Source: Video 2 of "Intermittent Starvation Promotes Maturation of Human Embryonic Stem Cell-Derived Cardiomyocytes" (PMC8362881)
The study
The authors differentiate human embryonic stem cells (line H1) into cardiomyocytes in a dish, starve them repeatedly with Earle's balanced salt solution (EBSS), and test whether this changes their structure, metabolism and electrical and calcium behaviour.

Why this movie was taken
It records the spontaneous activity of H1 cardiomyocytes treated with EBSS; Supplementary Movie 1 is the untreated control. The match to the treated group rests on the file number, as no label in the frames names the treatment. The main protocol is EBSS for 2 h per day for 10 days from day 15 of differentiation, with analysis on day 35; the day of this movie is not stated. It is a single panel of transmitted light (phase-contrast-like) without a fluorescent marker. Frame interval and duration are not given and no clock is printed. The scale bar reads 100 pixels (像素), so the physical scale is unknown.

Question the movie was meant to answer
Do the treated cells contract spontaneously, and if so, where in the field, how often and how regularly?

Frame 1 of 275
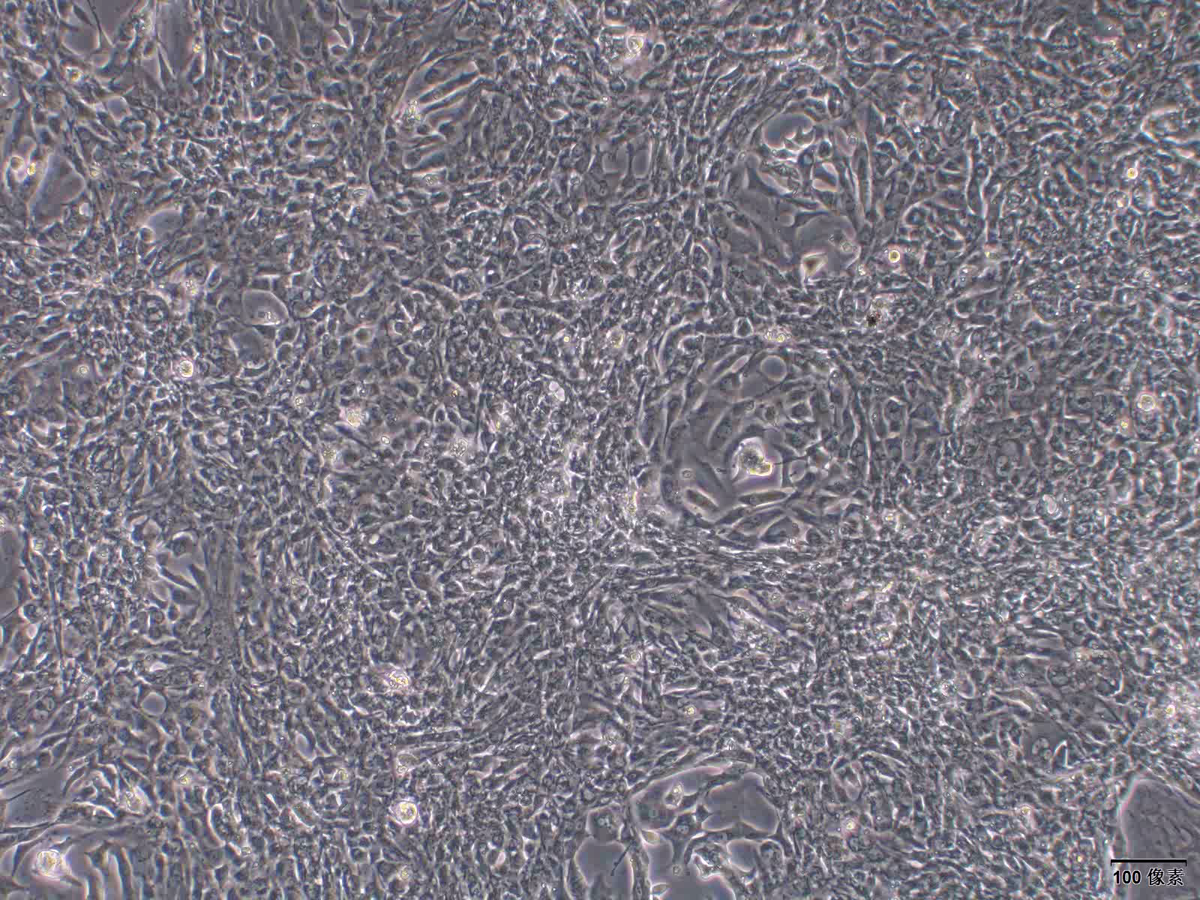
The cells form a nearly confluent sheet derived from human embryonic stem cells, and the cardiomyocytes in it should be able to beat without a stimulus. In such immature cardiomyocytes, other work shows that pacemaker currents and cycling of calcium from internal stores bring the membrane to threshold; calcium then enters through L-type channels, releases more from the sarcoplasmic reticulum, and lets myosin pull on actin in the sarcomeres. Gap junctions pass the excitation on, so a coupled sheet can shorten almost as one, whereas poorly coupled patches beat separately or stay still. Repeated EBSS starvation removes amino acids and serum and typically induces autophagy, which could remodel the contractile and metabolic machinery; the movie asks whether treated cells still beat, where, and how regularly.

The sheet looks largely intact: small, tightly packed cells touch on all sides, giving a continuous path for conduction. Larger, flatter cells spread in islands, one ringed by curved, elongated neighbours; these are probably non-myocytes or thinly spread cells, though without a marker identity is open. Scattered rounded, refractile cells are probably dying or detaching. A single frame cannot show whether the sheet is contracted or relaxed, so this serves as the reference shape.

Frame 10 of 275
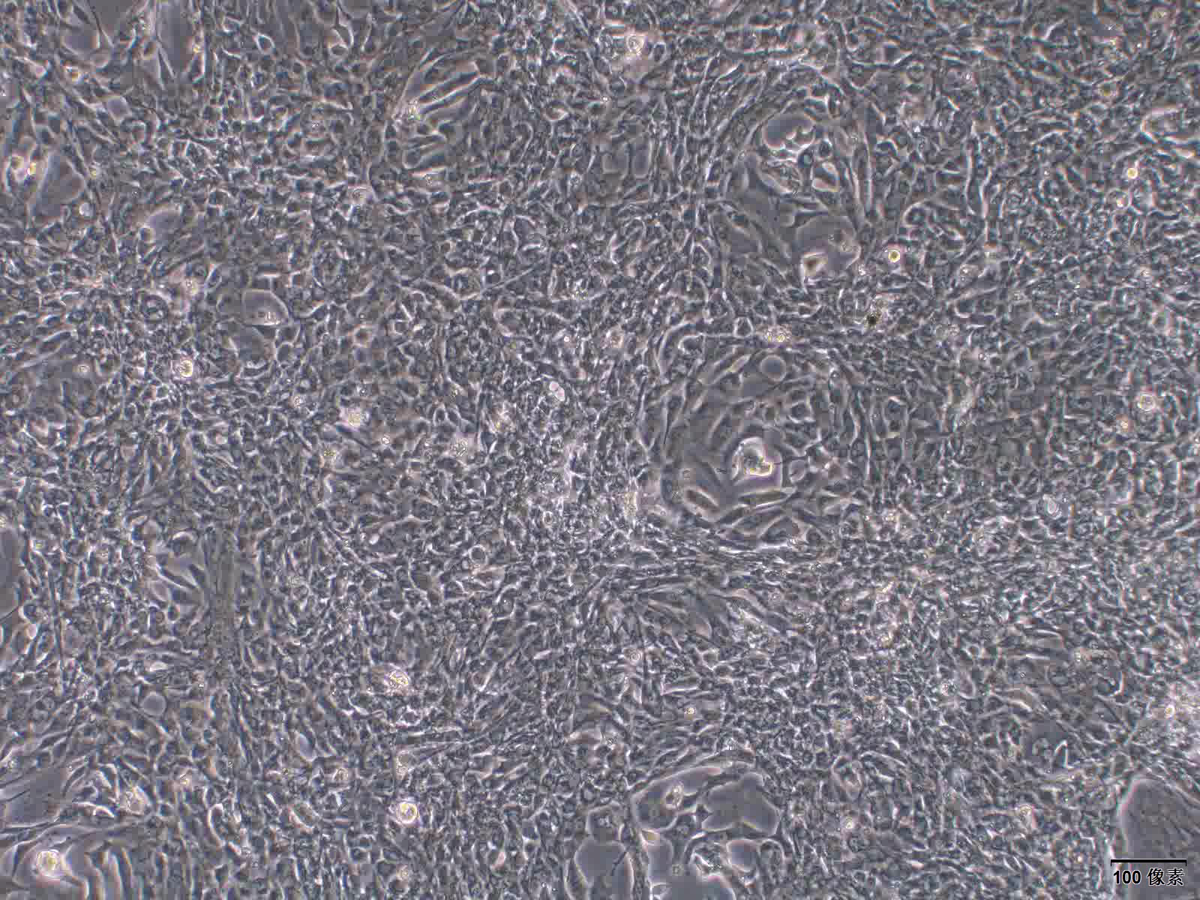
The sheet holds one shape over this short interval. Packed cells, the ringed island and the large flat cells near the lower edge keep their spacing, with no shared pull or recoil, and the slight softening of fine texture is compression.

Stillness alone does not reveal the phase of the beat. The cardiomyocytes could be relaxed between beats, with SERCA and the sodium-calcium exchanger keeping cytosolic calcium low while pacemaker currents slowly depolarise the membrane. They could equally be held shortened, with calcium still high enough to keep myosin bound to actin. In single stem cell-derived cardiomyocytes filmed elsewhere, the relaxed pause was much longer than the fully contracted hold (PMC3984432), so rest is the more common state, but a sheet pulling against its neighbours need not behave like a single cell. A change of shape is needed to tell the two apart, and the frame interval is unknown.

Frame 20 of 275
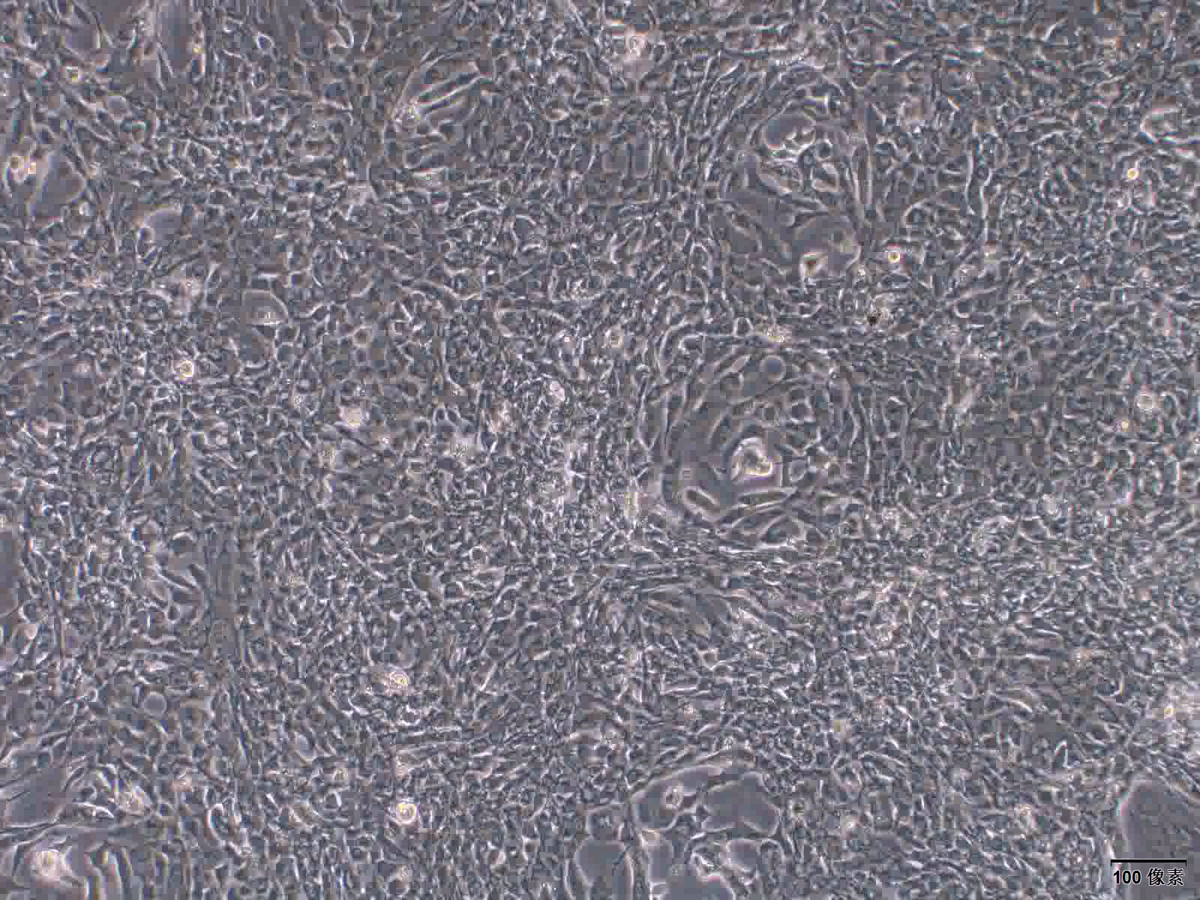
The sheet starts to relax: by frame 20 its patches have moved together but in different directions, with almost no net shift of the field, so the movement arises within the cells and not from the stage. Patches of small packed cells spread, while the ringed island and the slender cells beside it, on the side toward the large flat cells, are squeezed back. That pattern fits myocytes lengthening as they let go of the tissue they had been stretching, which makes the first frames of the movie a held contraction.

The shift is only a small fraction of a cell width, easy to lose beneath the flicker of cell borders. In other cardiomyocytes this phase begins when SERCA returns calcium to the sarcoplasmic reticulum and the sodium-calcium exchanger expels it, so thin filaments switch off and myosin detaches. Calcium is not imaged here, so that cause is inferred. Compression refreshes the picture every ten frames, so the exact start of relaxation is uncertain.

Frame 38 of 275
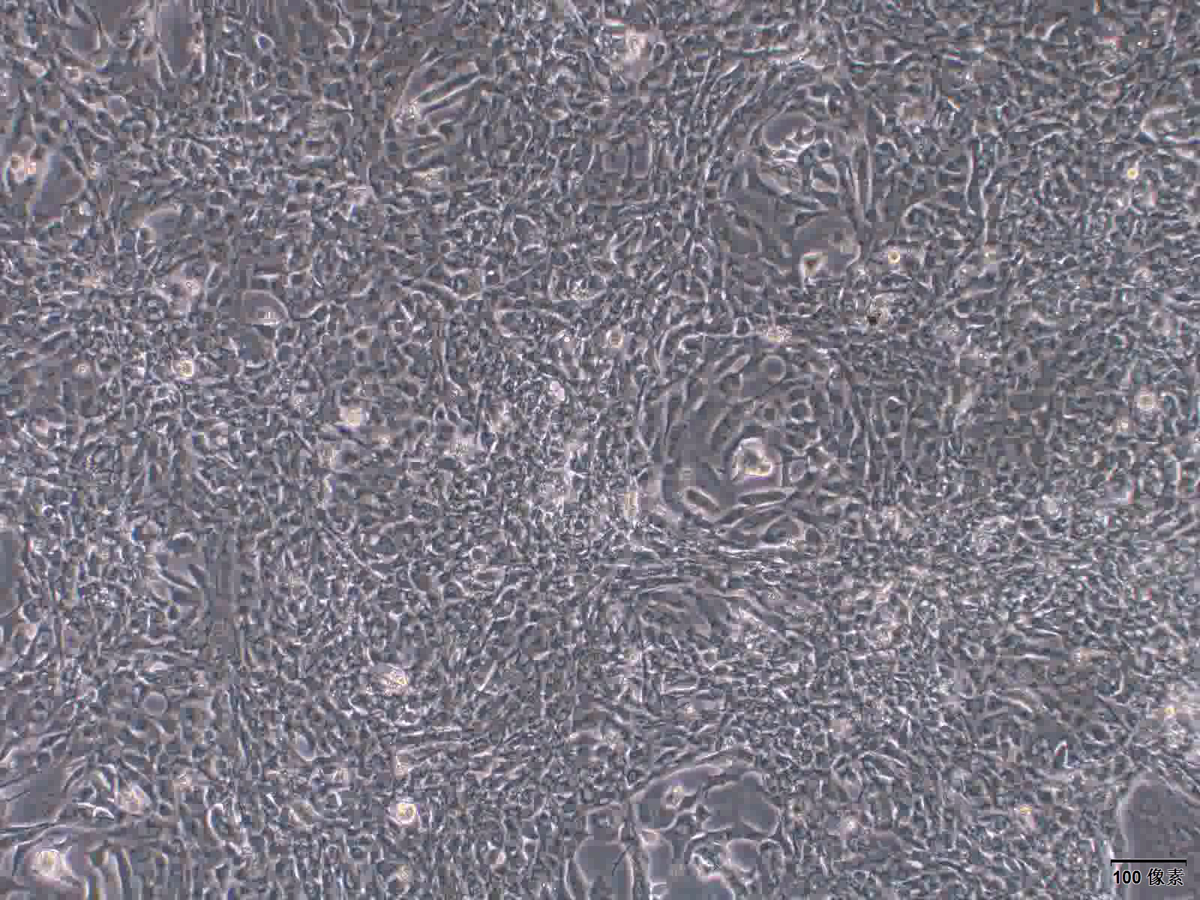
The sheet finishes relaxing by about frame 30 and then rests. Packed patches complete their outward spread, the ringed island and its neighbours return fully, and from there to frame 38 the cells keep their spacing.

The release is gradual, with a large early part and a slower tail. In other cardiomyocytes such a tail reflects the time needed to clear the last calcium and detach the remaining cross-bridges, while stretched matrix and passive neighbours pull the shortened cells back to length; the movie shows the movement but not which step limits it. The flat cells and the cells ringing the island may contribute this elastic recoil without contracting themselves, but their identity is open. The sheet returns to a steady resting shape with no visible residual shortening, so the treated myocytes can relax as well as hold tension. During the following stillness pacemaker currents are probably depolarising them towards the next beat.

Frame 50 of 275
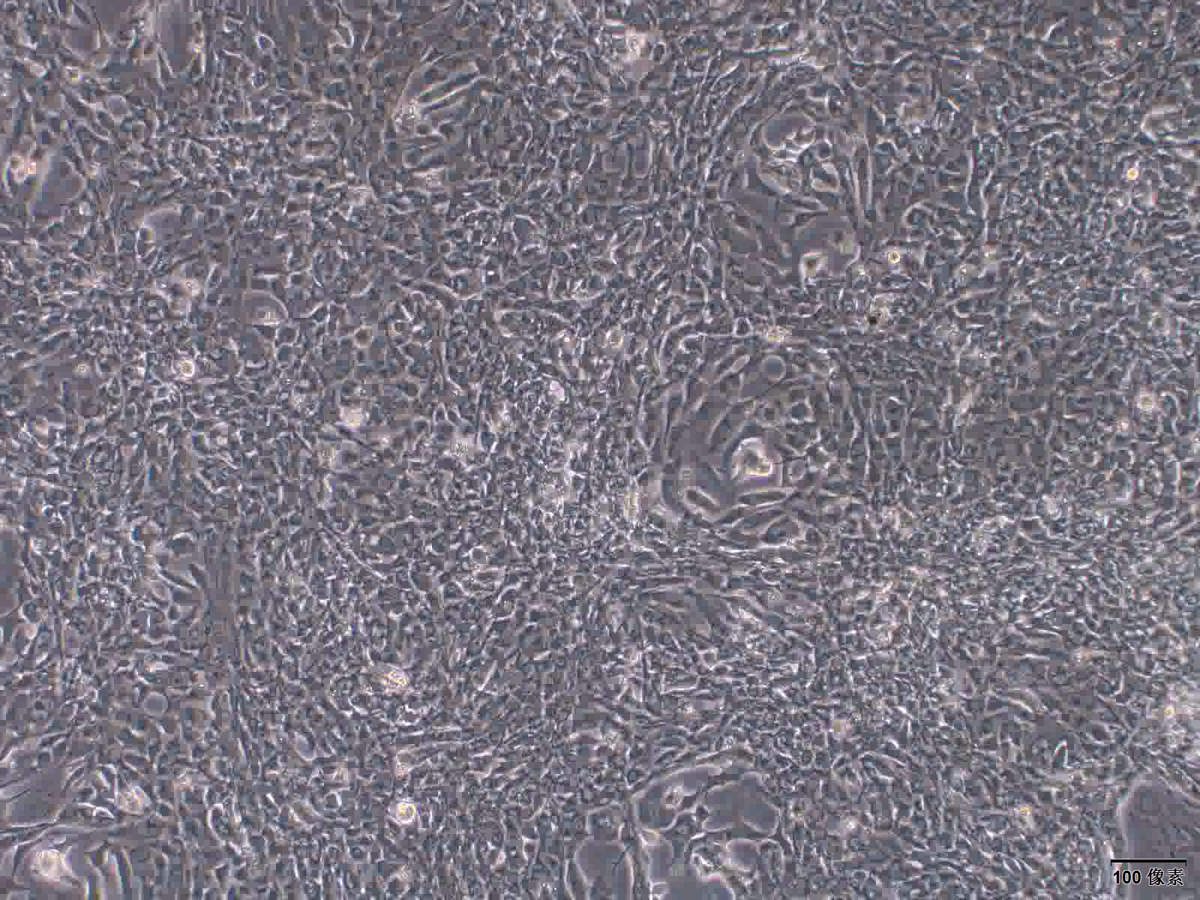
The sheet stays in its resting shape between frames 38 and 50. Packed cells beside the ringed island, its rim cells and the nearby rounded cells keep their spacing, and only border texture varies.

Following a visible relaxation, this is best read as the diastolic pause, not as a sheet unable to contract. In spontaneously active human embryonic stem cell-derived cardiomyocytes, diastolic potentials are shallow, around -50 to -60 millivolts, and blocking L-type calcium channels stops both electrical activity and contraction (PMC3197640), so inward calcium current helps carry the membrane to threshold. The pause is therefore probably a slow depolarisation that leaves no mechanical trace. Its length depends on how strongly a few leading cells drive the many neighbours electrically joined to them. No voltage or calcium signal is recorded, and stillness in this interval says nothing about an effect of EBSS.

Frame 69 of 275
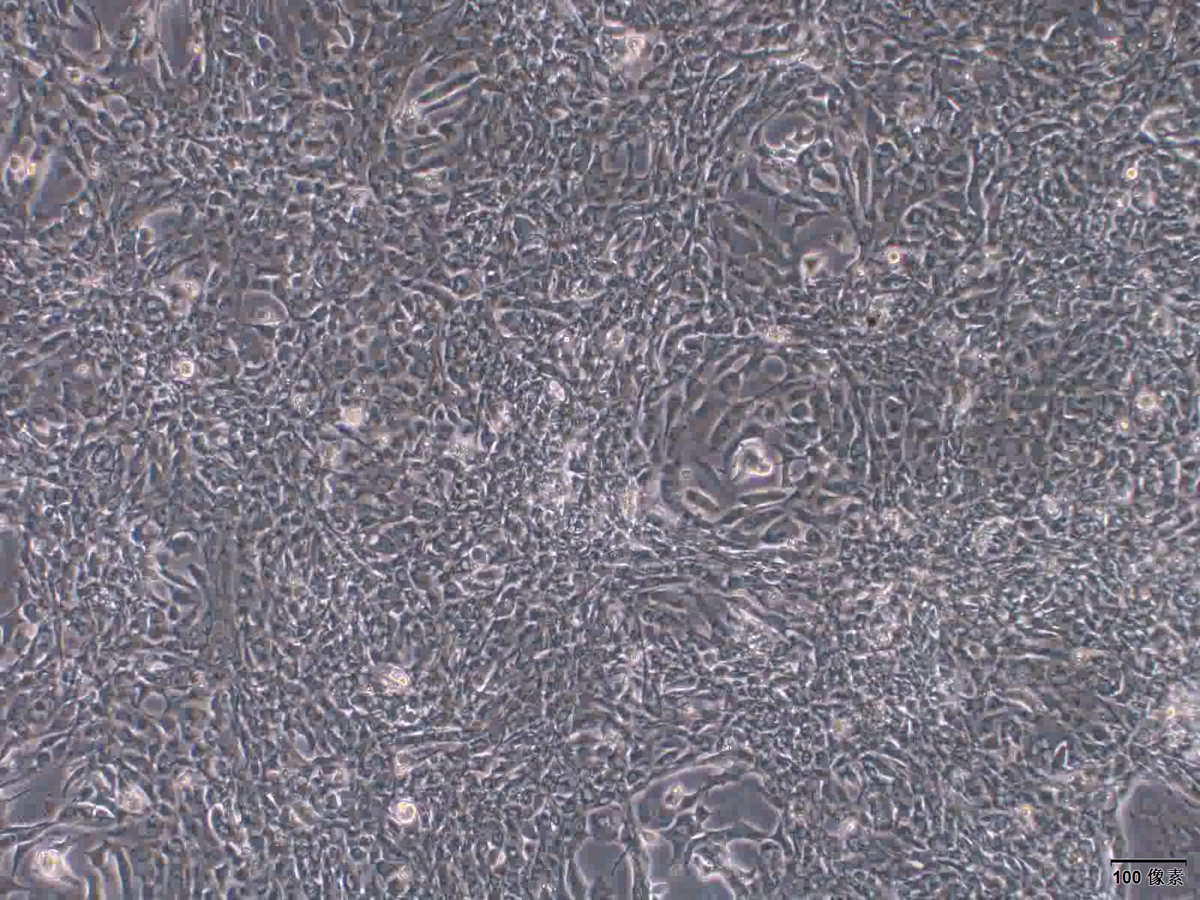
The sheet rests until about frame 64 and then contracts, the first onset seen in this movie. From frame 65 patches of packed cells draw inward, and by frame 69 they have covered at least half the distance back to the shape held at the start. The ringed island and the slender cells beside it, toward the large flat cells, are pulled wider in turn, as expected when active myocytes shorten against less contractile neighbours.

All parts of the field join within a few frames of one another. Such near-synchrony fits a sheet coupled by gap junctions, with excitation spreading faster than these frames can follow; neither the pacemaking site nor the conduction path is visible. The shift is a fraction of a cell width. In other cardiomyocytes the quick start follows calcium entry through L-type channels and release through ryanodine receptors, which switches on the thin filaments almost together. The treated cells therefore beat spontaneously after a pause of some 50 frames.

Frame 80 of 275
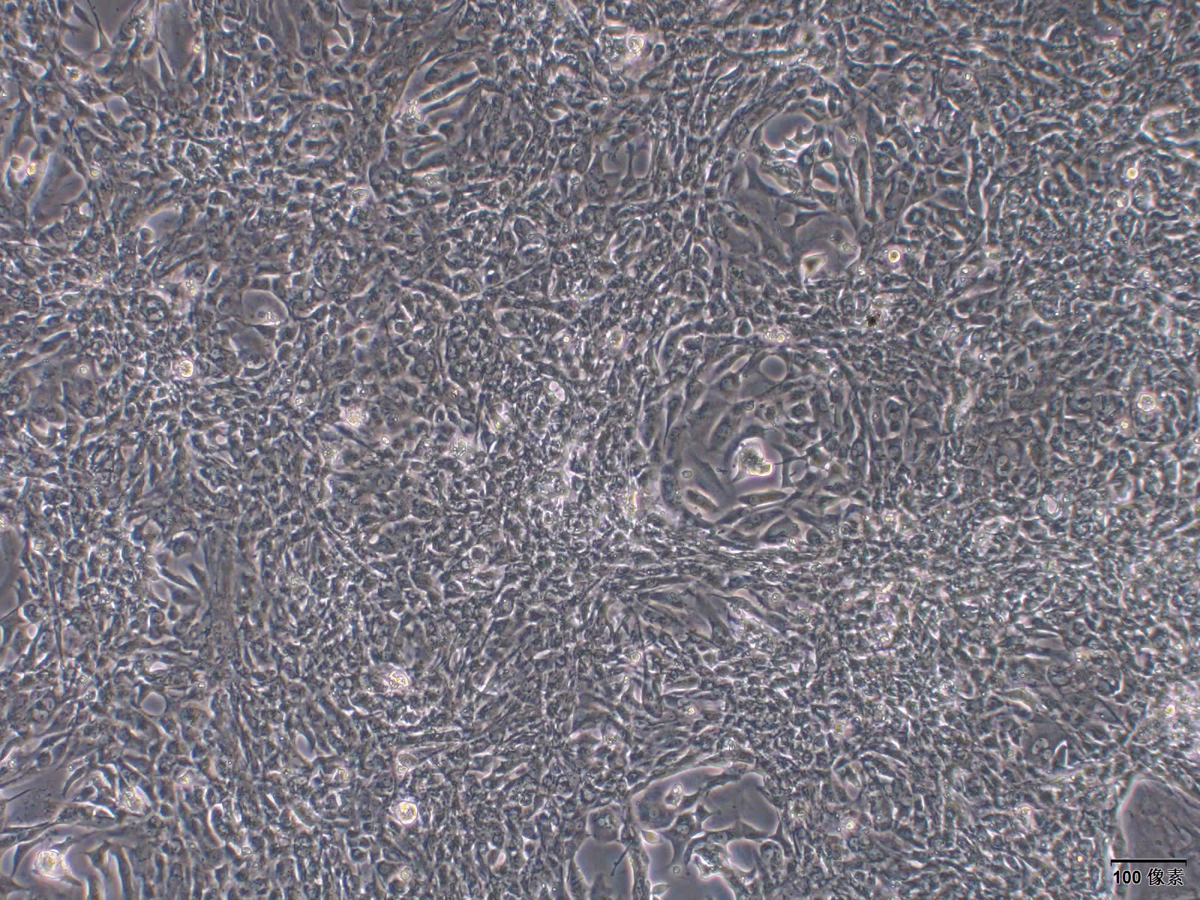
The sheet completes its contraction by frame 70 and holds it through frame 80. Packed patches end about 1 to 2 percent smaller in area than at rest, while the ringed island and the slender cells beside it are stretched by about 1 percent; the large flat cells at the lower edge hardly move. Regions that shorten and regions that lengthen balance, because the sheet stays attached to the dish and cannot shrink as a whole.

This near-isometric mechanics explains why a field-wide beat is so hard to see: sarcomeres pull, but stiff neighbours and matrix anchors limit shortening. The hold suggests that calcium stays high enough to keep cross-bridges cycling. In human embryonic stem cell-derived cardiomyocytes, action potential duration varies several-fold between cells (PMC3197640), and a long plateau would prolong calcium entry; whether that accounts for this hold is a guess. Finer texture in the current frame is a refresh of the compressed image, not a change in the cells.

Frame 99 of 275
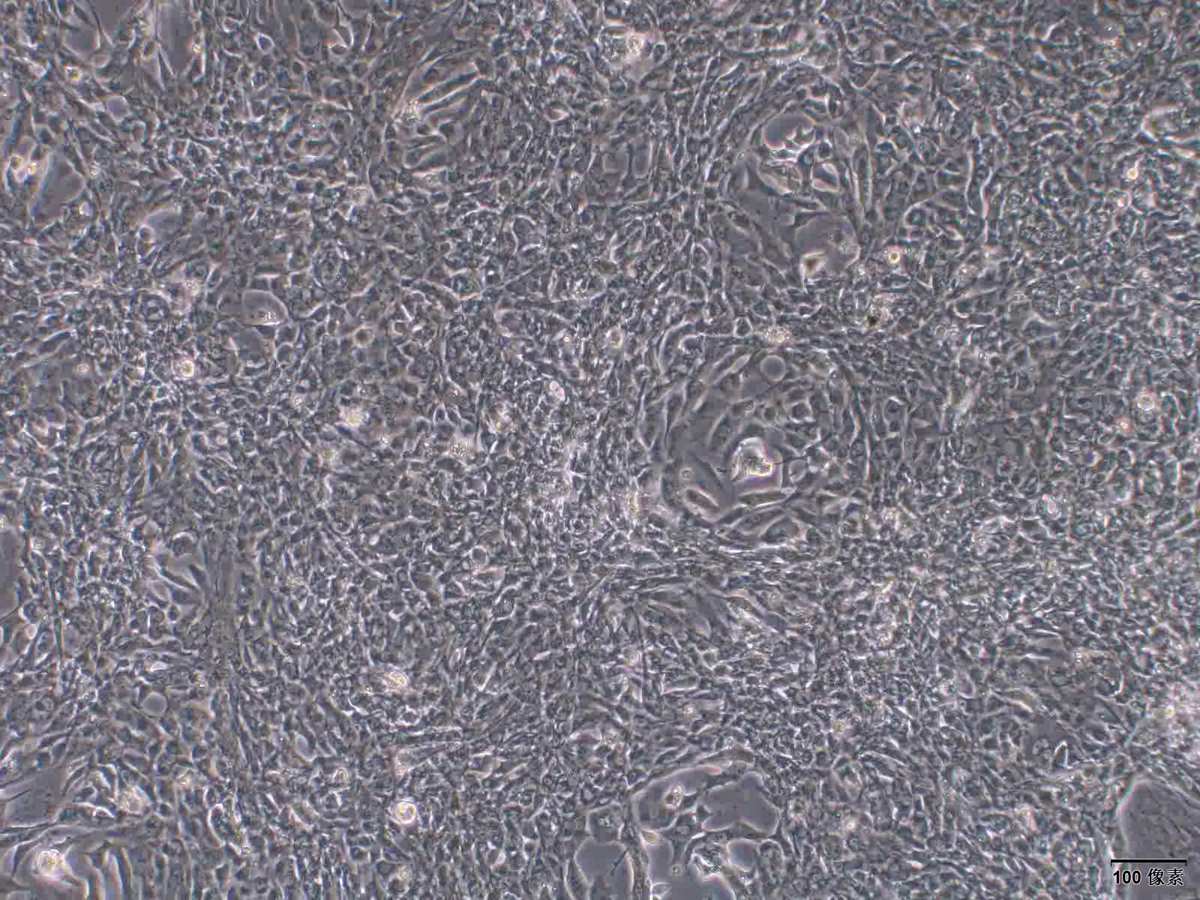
The sheet holds its contraction until about frame 85 and then relaxes, with more than half of the displacement recovered by frame 99. Packed patches spread again, and the ringed island and the slender cells next to it are released from stretch.

The release takes well over ten frames, whereas the preceding contraction took about five. This asymmetry also appears in single stem cell-derived cardiomyocytes filmed elsewhere, where relaxation usually lasted longer than contraction (PMC3984432). Activation is quick because calcium release is triggered almost at once along a coupled sheet; relaxation must wait for calcium to be pumped away and cross-bridges to detach. The same asymmetry confirms that the inward movement of packed cells is the active phase. About 27 frames separate the midpoints of contraction and relaxation. Without a frame rate this cannot be called slow or fast, and it cannot yet be linked to starvation.

